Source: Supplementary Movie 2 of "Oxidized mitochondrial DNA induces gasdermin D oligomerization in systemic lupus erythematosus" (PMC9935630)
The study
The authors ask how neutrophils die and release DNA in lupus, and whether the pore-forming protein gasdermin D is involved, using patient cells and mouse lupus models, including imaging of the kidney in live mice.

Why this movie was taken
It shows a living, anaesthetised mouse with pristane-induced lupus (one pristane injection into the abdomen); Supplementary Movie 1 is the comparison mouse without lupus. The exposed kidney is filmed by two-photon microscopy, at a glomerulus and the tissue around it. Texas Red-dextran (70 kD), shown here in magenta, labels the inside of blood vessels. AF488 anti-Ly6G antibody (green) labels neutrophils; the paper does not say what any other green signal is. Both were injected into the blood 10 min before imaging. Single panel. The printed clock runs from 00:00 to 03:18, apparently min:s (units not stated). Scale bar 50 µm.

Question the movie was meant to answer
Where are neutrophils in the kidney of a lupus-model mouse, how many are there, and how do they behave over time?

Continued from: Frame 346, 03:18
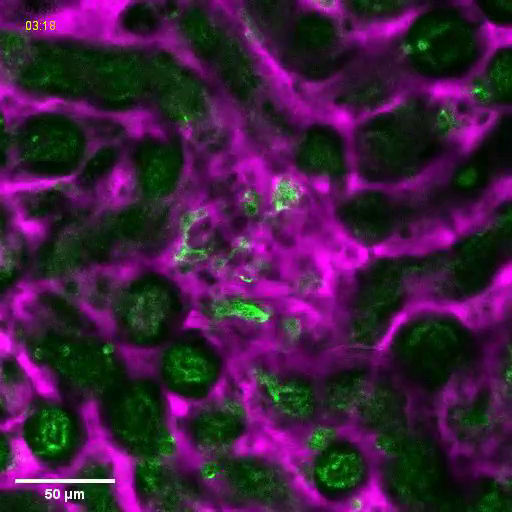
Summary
The kidney filters blood through the glomerulus, whose capillary loops stay perfused with plasma throughout. Neutrophils entering the tuft can stick to its endothelium or lodge in narrow loops. From 00:00, several Ly6G-positive cells already sat there, and most groups stayed in the tuft to 03:18 while changing outline. At the edge, neighbours lined a loop as a C by 00:44 and remained so. One lower-tuft cell crawled about 13 µm in the first 65 s, and became part of an elongated chain evident by 01:29. A probable neutrophil arrived in an upper loop between 00:56 and 00:58, slid about 4 µm, stopped, and pressed against its partner by 02:18. A cell near the chain stretched toward it from 02:11 and was lost as a separate body by 02:34; it either joined the chain or left the imaged plane, since a weak body emerged at its old place from 03:01. Between tubules, many neutrophils stayed put, two crawled 7–8 µm (00:00–00:20 and 02:52–03:06), and others appeared suddenly at 01:41–01:42 and 03:08–03:09 or gradually at 02:34–02:42. Plasma flow near the marginal junction fluctuated without dislodging the glomerular cells. No cell visibly ruptured. Focus shifts probably explain some appearances, fadings and shape changes.

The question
The movie answers the question partly. Neutrophils occupy glomerular capillaries and vessels between tubules. Roughly five to eight likely neutrophils are in the tuft at 00:00 and seven to ten at 03:18, with perhaps five to nine between tubules. These are rough counts: touching cells, faint bodies and one optical plane prevent exact numbers, so the apparent rise is not secure recruitment. Behaviour is clearer: most glomerular cells stay and reshape, and the few that travel do so at crawling speeds of roughly 10–20 µm per minute. Frames 00:44, 01:15, 02:18 and 03:18 show this, and 00:58–01:05 shows the clearest arrest.

In the comparison mouse (Supplementary Movie 1, about 2 min, one glomerulus) there is no comparable resident cluster: one neutrophil lies beside the tuft at the start, and another moves along its margin for about 9 s and goes. In healthy mice elsewhere, about 10 neutrophils per hour adhere in a glomerulus for about 3.5 min each [PMC10909409], which would leave on average fewer than one present at a time. So the number present here stands out more than the time each stays. One glomerulus per mouse is not proof; replicates are needed, and cell death, gasdermin D pores and DNA release were not labelled.

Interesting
Held neutrophils come to lie in contact or overlap, as in the C, the upper pair and the lower band. They may signal to one another or share an adhesive or narrow capillary. I am fairly sure of the closeness, unsure of the cause. In acute glomerular inflammation elsewhere, retention depends mainly on the integrin Mac-1 [PMC10909409]; three-dimensional imaging with Mac-1 or LTB4-receptor blockade would test it here.

Plasma brightness beyond the marginal junction surges and collapses within seconds, probably as red cells and plasma alternate. At the junction itself a dark centre about 5 µm wide comes and goes repeatedly (for example 01:35–01:44, 02:18–02:24 and about 02:42–03:08). It lasts too long for a freely flowing red cell, so it may be an unlabelled held cell or tissue moving through focus. I am moderately sure of the flow, unsure of the dark centre; fast line scans and labelled red cells and monocytes would test it.

Dextran-channel signal fades in some tubule lumens while most vessels change much less. In the lumen beside the tuft it drops by about 70%, with a half-time near 40 s, while the other channel there is steady, so focus is unlikely. Filtered dextran, perhaps a small fraction of it, may be washing out; bleaching of slow-moving dye could mimic this. Whether the lupus barrier leaks more is open. Size-fractionated dextrans, lower laser power and urine measurements would help.

